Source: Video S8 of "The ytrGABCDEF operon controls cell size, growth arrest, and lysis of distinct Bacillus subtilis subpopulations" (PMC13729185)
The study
The authors compare B. subtilis strains lacking single genes, several genes or all of the ytr operon, which encodes putative ABC transporter proteins and the repressor YtrA. They look at cell shape and growth under different temperature conditions.

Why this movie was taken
It is one of a set of time-lapses of wild type and ytr mutants. The caption gives strain PD3, ΔytrC (YtrC is a predicted transmembrane channel protein). The next video, strain PD2, is also captioned ΔytrC, so one label may be an error. Overnight cultures grown at 37°C were diluted, grown at 24°C for 4 h, re-adjusted to OD600 0.05 and spotted on a 1.2% agarose/10% LB pad. Single-panel phase contrast at 24°C, with no fluorescent marker; dense cells look dark on grey. Images every 5 min for a stated 6 h, although the file's 81 frames would span somewhat longer. Field of view 134.5 µm; no printed clock or scale bar.

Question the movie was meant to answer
How do individual cells of this mutant behave over time on the pad at 24°C, and do they all behave alike?

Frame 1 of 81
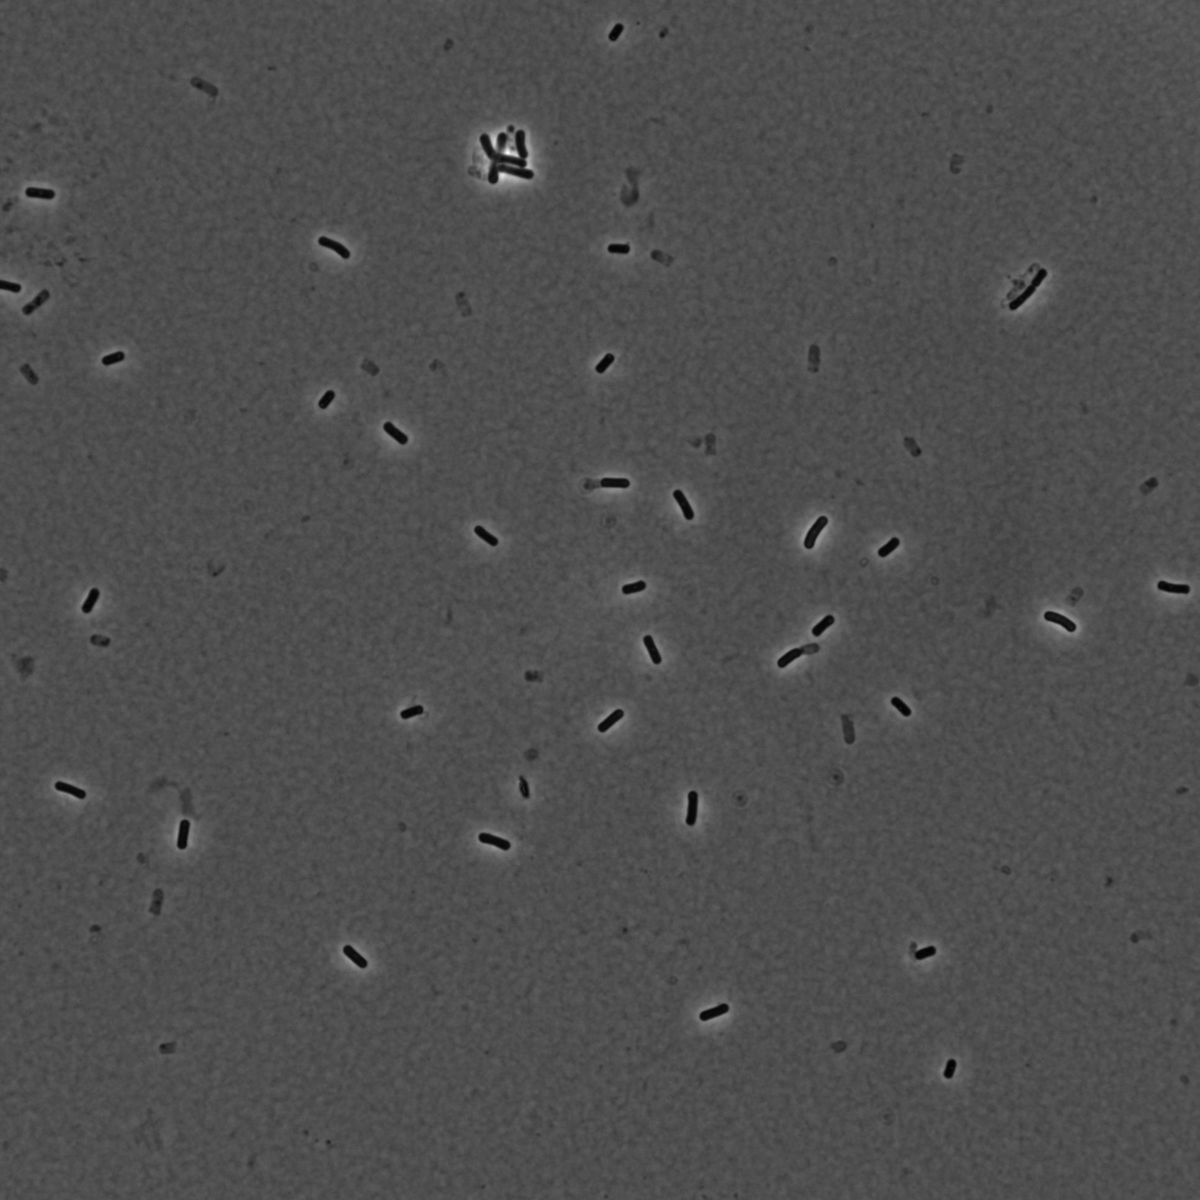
These are *Bacillus subtilis* rods, each a cytoplasm under high turgor held in by a thick peptidoglycan wall. A rod normally elongates by inserting new wall along its sides, guided by the MreB machinery, while autolysins cut old wall to let it stretch; it then divides at a mid-cell septum, and the daughters may stay linked for a time. This strain lacks YtrC, a predicted membrane channel subunit of the Ytr ABC transporters. In other work, excess Ytr production disturbs the wall, so losing one component might affect growth or survival. The movie asks whether cells shifted from 37°C to 24°C grow on dilute medium, and whether all do.

At the start the population is already split. About three dozen cells are phase-dark, so their dense cytoplasm is intact; most are single, straight or gently curved rods roughly 2–4 µm long and 1 µm wide, with no gross bulging. Scattered among them are pale, rod-shaped ghosts, whose walls persist after the contents have leaked out. Some ghosts abut a dark cell end to end, probably as dead sisters, so death can strike one of two relatives. These cells lysed before imaging, in the overnight culture or during the 24°C growth; one frame cannot say which, nor whether the dark cells are growing.

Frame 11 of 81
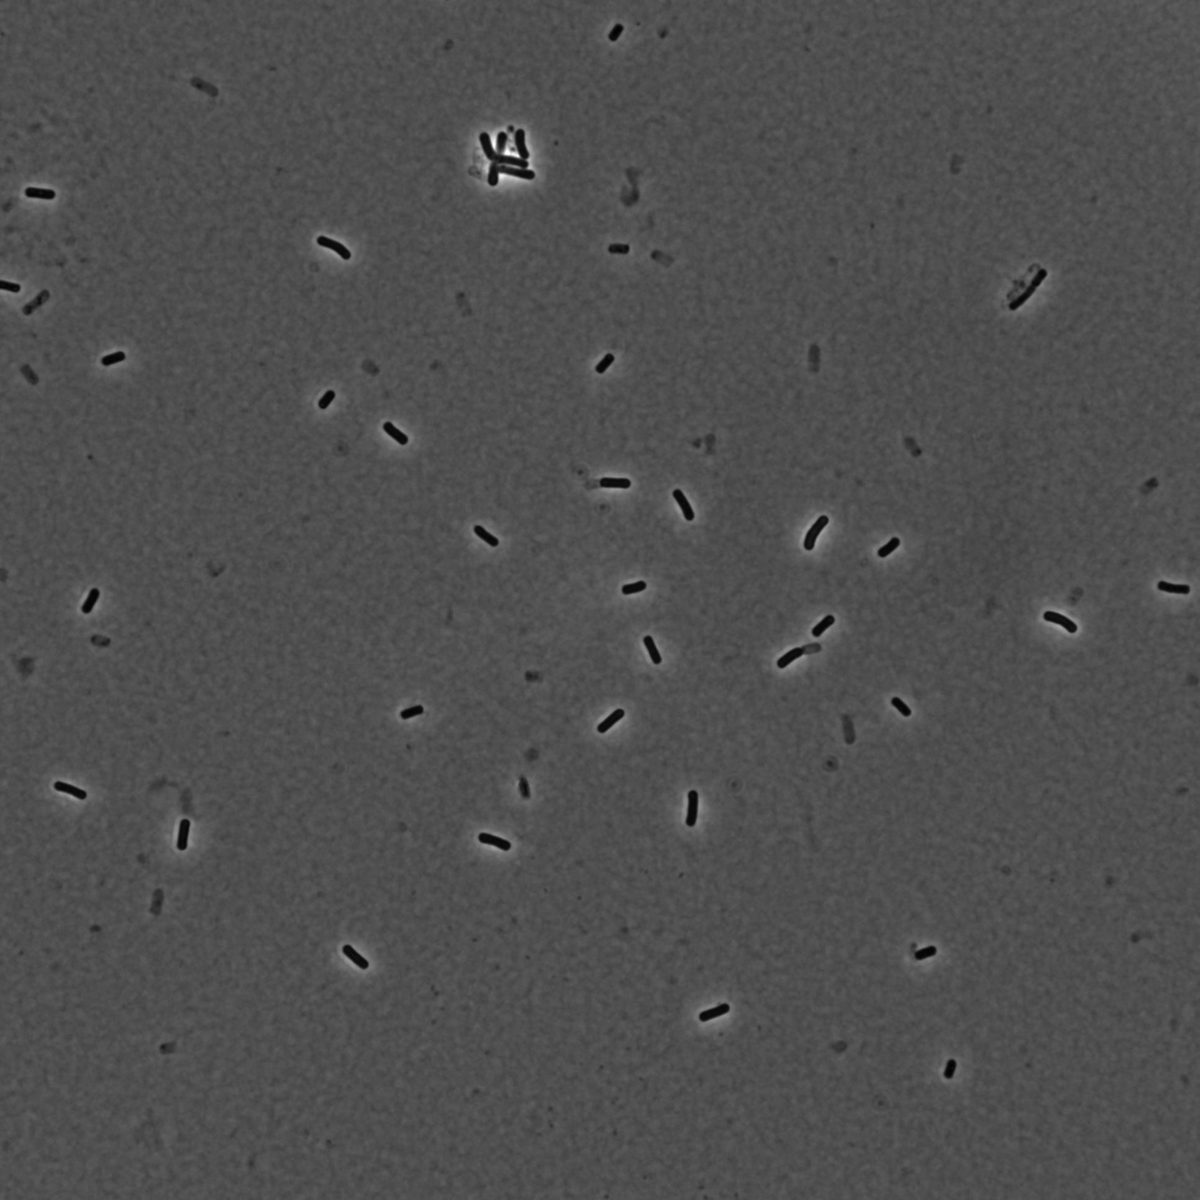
The survivors are mostly holding rather than growing: over about 50 minutes no cell visibly divides, and most rods stay within about 0.1 µm of their starting length. Only five of the longer rods, including the two that abut ghosts, have gained a little more, about 0.3 µm or 7–10%. That fits a lag while cells adjust to fresh but dilute medium at 24°C, where wall and protein synthesis are slow. Damage or dormancy could look the same so far.

Death, however, continues on the pad. One short rod beside an existing ghost starts phase-dark and turns steadily paler and patchier through the interval, yet keeps its rod outline. Its envelope is therefore probably leaking cytoplasm slowly through a small breach or failing membrane, rather than bursting. The thin, irregular cell below the centre also pales slightly. So not all the ghosts must predate imaging, though most do; in other work, cooling itself induces autolysis in this species (PMC12772383). Dark cells paired with ghosts remain dense, so a sister's lysis has not yet spread to them.

In the same study's wild-type movie, most rods lengthen about 1.5-fold in their first 50 minutes. Those cells start longer, however, so they may have reached the pad already growing, and the lag here cannot yet be assigned to losing YtrC.

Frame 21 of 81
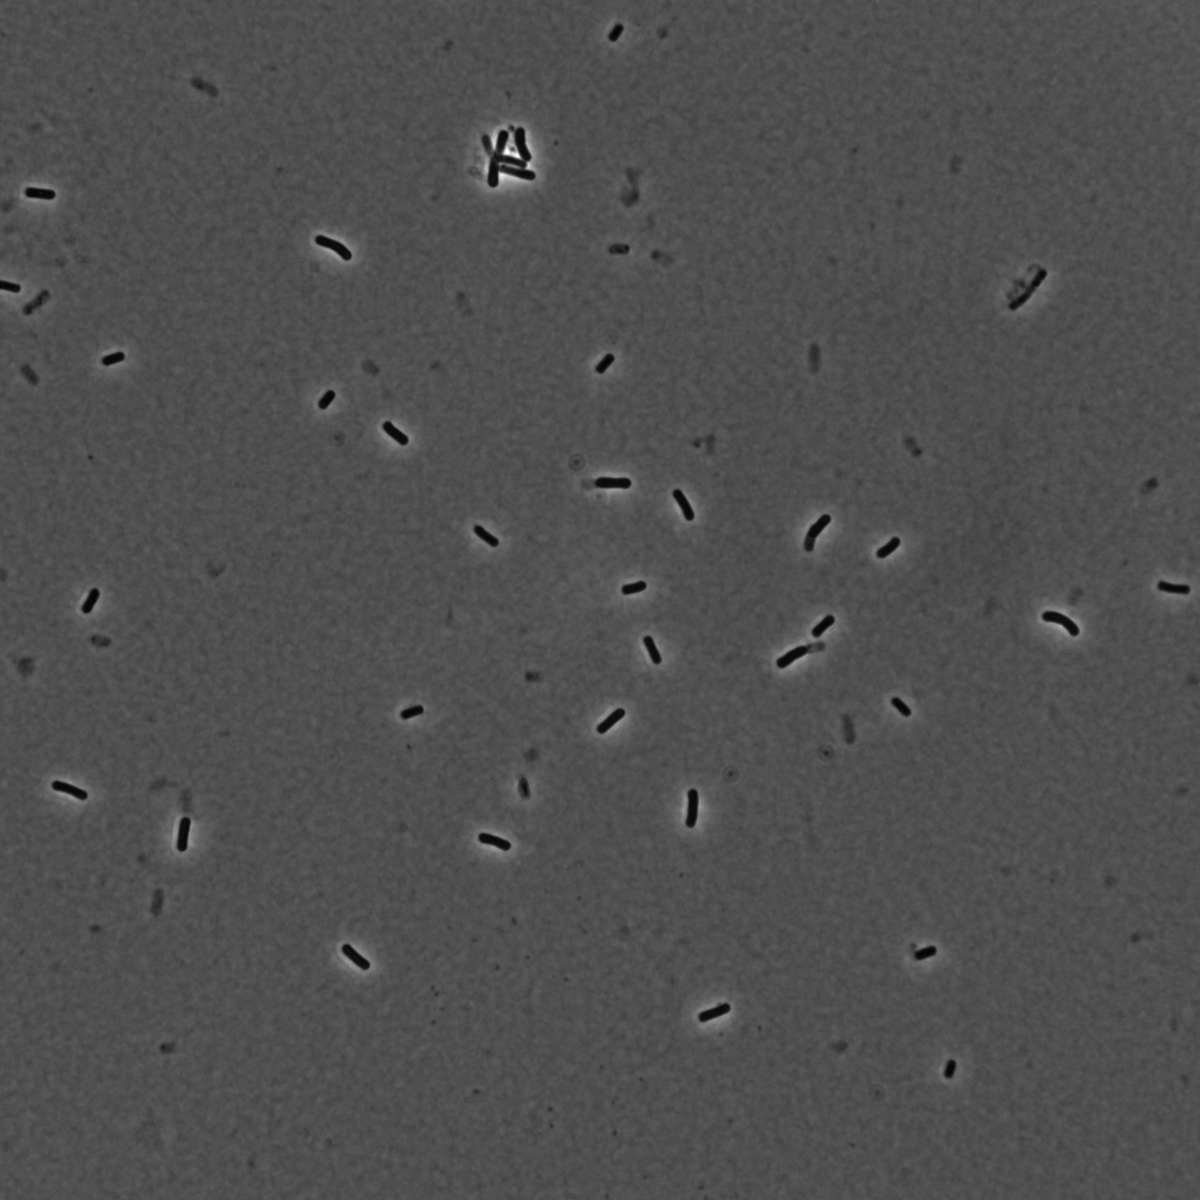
The population is now separating into growing, idle and dying cells. About seven isolated rods are clearly leaving lag: the two that abut ghosts have each gained roughly 0.6–0.75 µm in 50 minutes, and several curved or longer rods gain about 0.5–0.6 µm. Their walls can therefore expand at 24°C, and a dead partner does not stop growth. Many short rods keep their length, and no isolated cell clearly completes division.

Death also reaches cells that looked healthy. In the cluster, one rod loses density early in the interval while its neighbours stay dark, and the rod lying against debris turns gradually paler and patchy. Most telling, the long curved rod right of centre suddenly thins and pales in one half, late in the interval, while the other half stays dense. A septum has probably already sealed the two compartments, since continuous cytoplasm should fade together. Turgor loss in one daughter would explain the thinning, and end-to-end ghost pairs could arise this way.

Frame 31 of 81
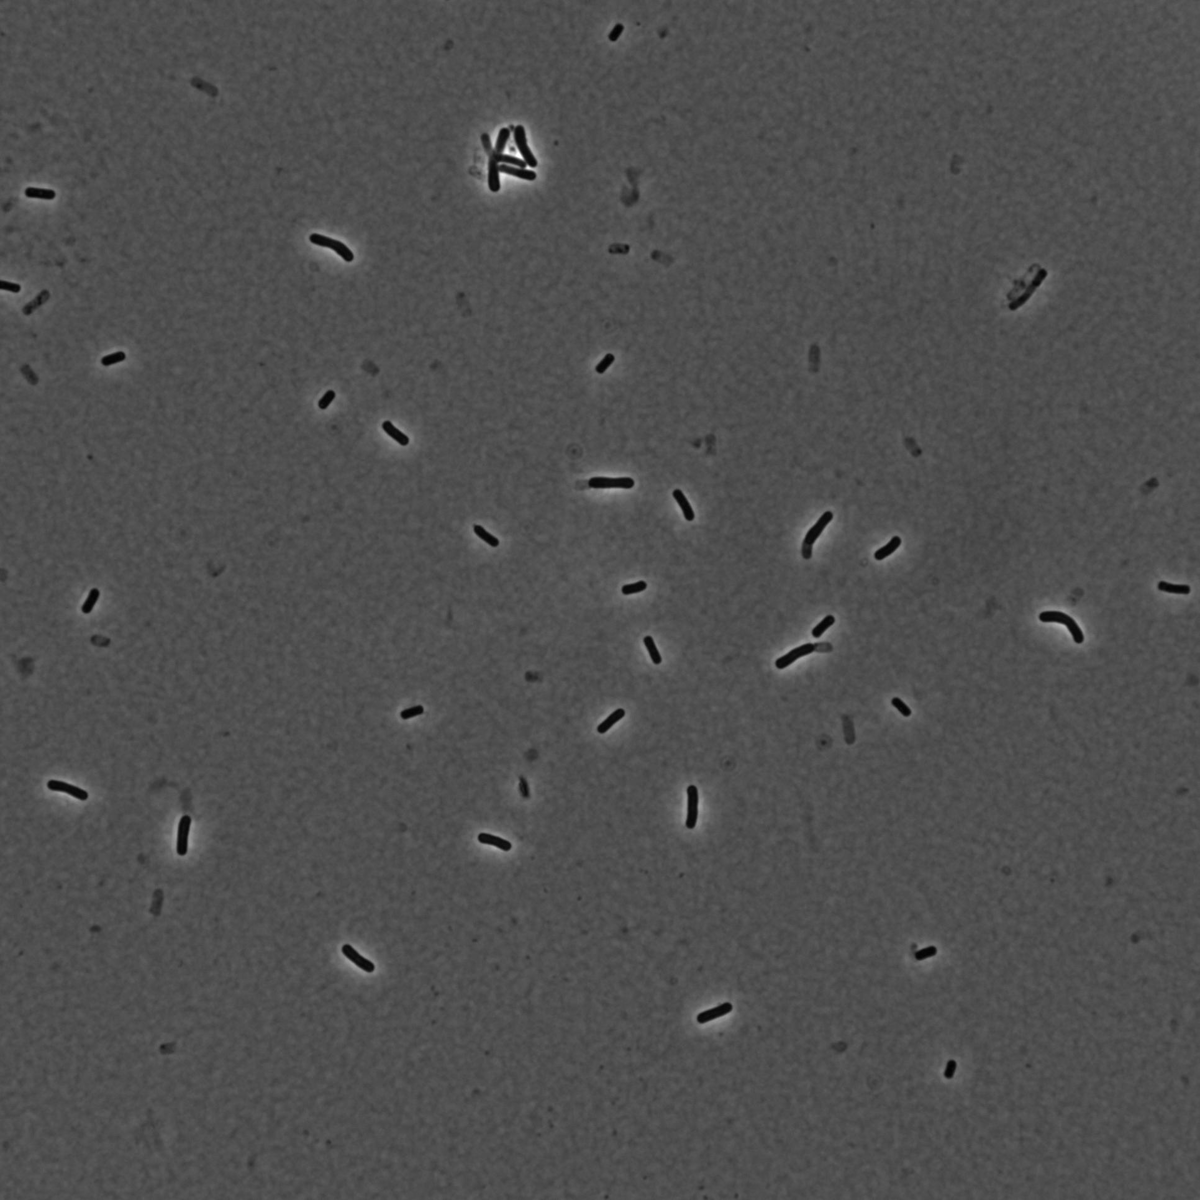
About a dozen survivors have now moved into faster elongation, while many short rods keep their length. The central rod beside a ghost grows from about 4 to 5.3 µm in 50 minutes, some 60% more than its earlier gain, and its ghost moves outward. Its partner's dead wall is therefore probably still attached at the shared pole and pushed along. The other ghost-bearing rod gains just under 1 µm, the two curved cells about 1.1 and 1.5 µm, and some clustered rods lengthen too. These cells keep an even width, so wall insertion appears to keep pace at 24°C. No isolated cell visibly separates, though phase contrast can miss septa.

The half-pale rod supports the sealed-septum reading: its faded end is now sharply bounded, while the other half stays dense and elongates. One daughter is thus failing as its sister grows. The short rod that was already leaking hardly fades further, so most of its soluble contents have probably gone, and few new cells join the dying. The idle rods may be dormant, damaged or simply slow to leave lag.

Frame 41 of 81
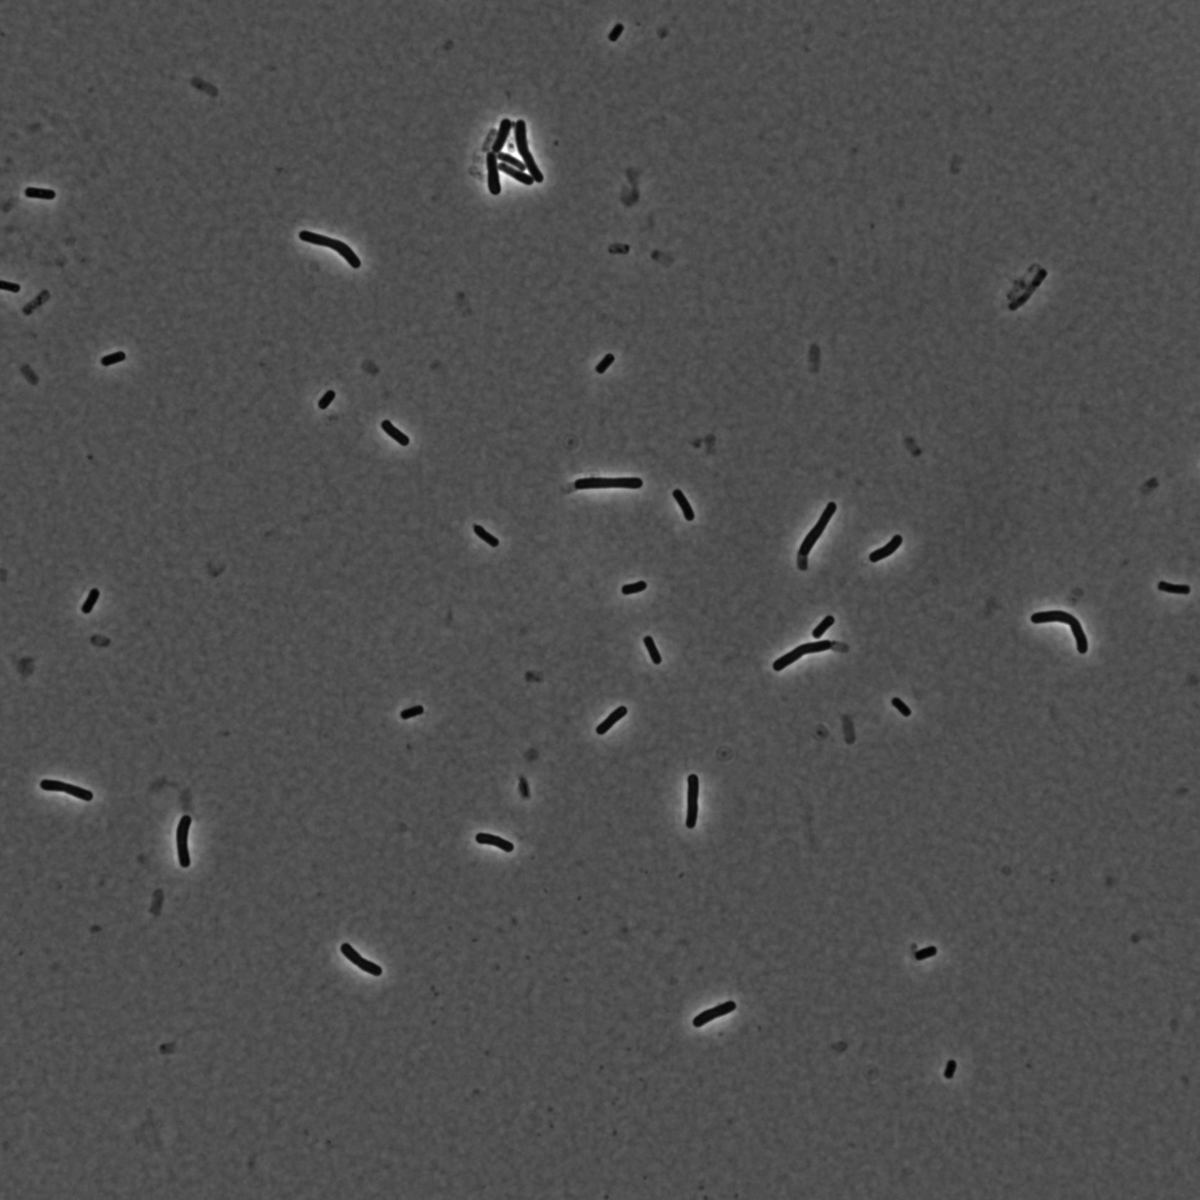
The growing minority is now out of lag, and its elongation is still accelerating. The central rod lengthens from about 5.3 to 7.5 µm, a relative gain of a little over 40% compared with about 30% in the previous 50 minutes, so it is doing more than simply growing in proportion to its size. Ribosome and wall-synthesis capacity are probably still rising. The curved cells and the dense half of the half-dead rod each add roughly 2.4 µm at even width, the latter still carrying its dead sister. No grower visibly separates, so division is lagging behind elongation or hidden septa are making chains.

Several medium rods add only about 1 µm or less, while about fifteen mostly short ones do not grow but stay dense, so they have not leaked.

In the cluster, one already greyer rod becomes a patchy ghost within about five minutes, late in the interval. That suggests abrupt envelope failure, unlike the earlier slow leak. A nearby rod still gains about 2 µm, so this death does not spread.

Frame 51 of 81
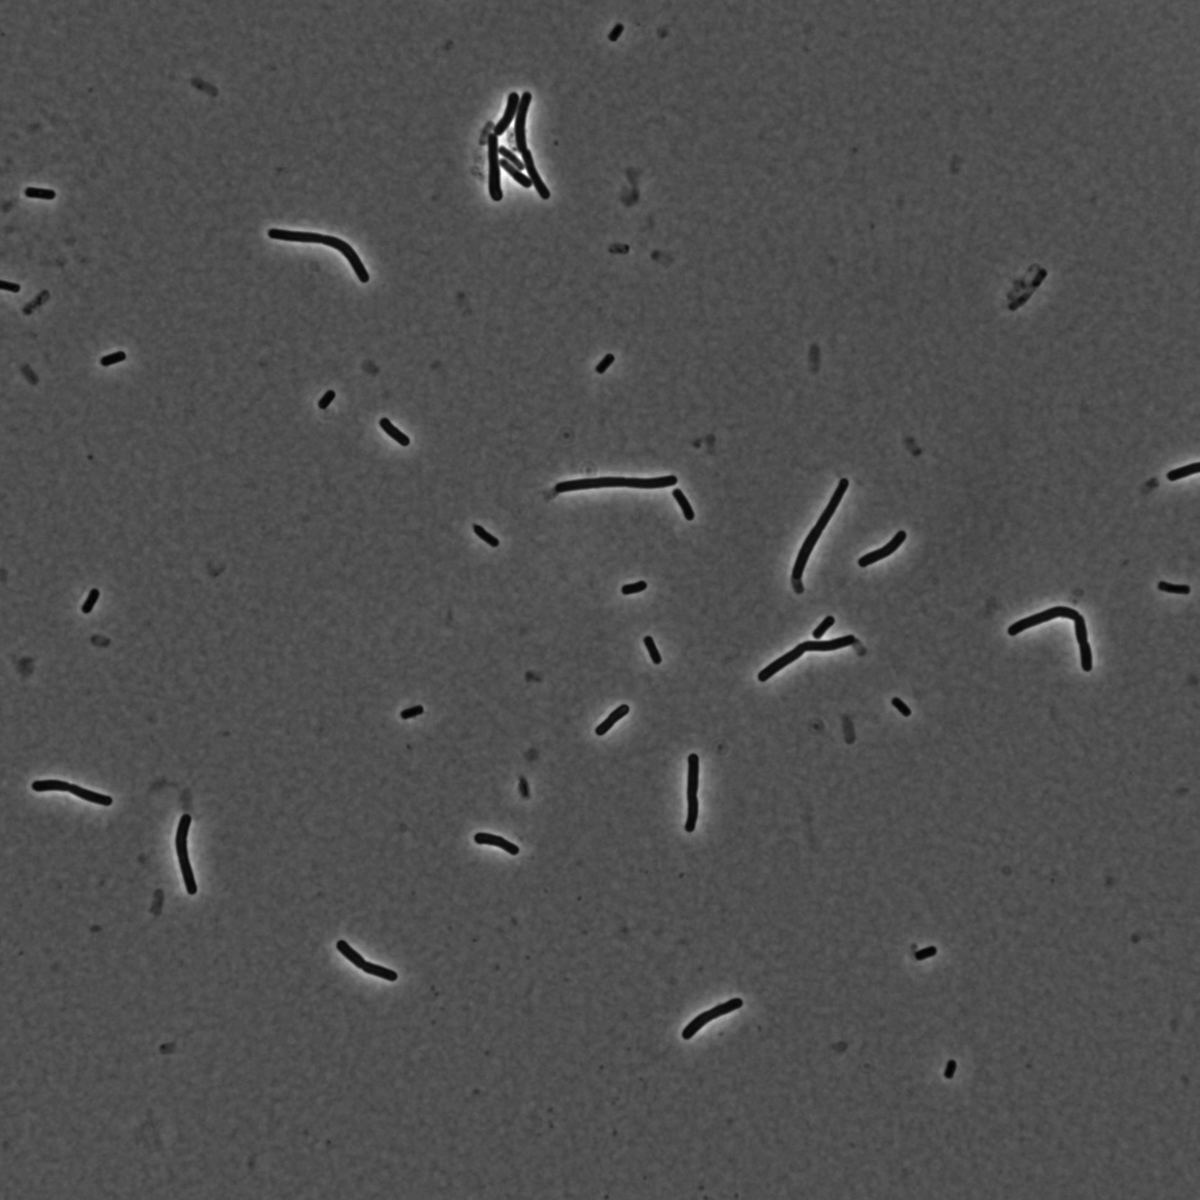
The fast growers are now close to doubling in length every hour, so the mutant's wall-building machinery can sustain rapid extension at 24°C. In 50 minutes the central rod lengthens from about 7.5 to 13.5 µm, and the curved cells and the dense half of the half-dead rod also gain about 5–6 µm each, without bulging. Both the absolute and relative rates have risen again.

Division is probably proceeding inside some of them. Several growers, including the lower-left rods and the vertical rod below centre, develop a kink or slight notch near mid-length. Septated daughters linked as a chain would bend at such hinges, although pushing against the pad could also kink a single cell. None visibly separates.

One ghost swings out of line with its growing partner, so that joint is flexible or coming loose, while the half-dead rod still carries its sister. No new lysis is clear. More than a dozen short rods remain dense but static, even beside fast growers, so local pad conditions alone hardly explain their arrest.

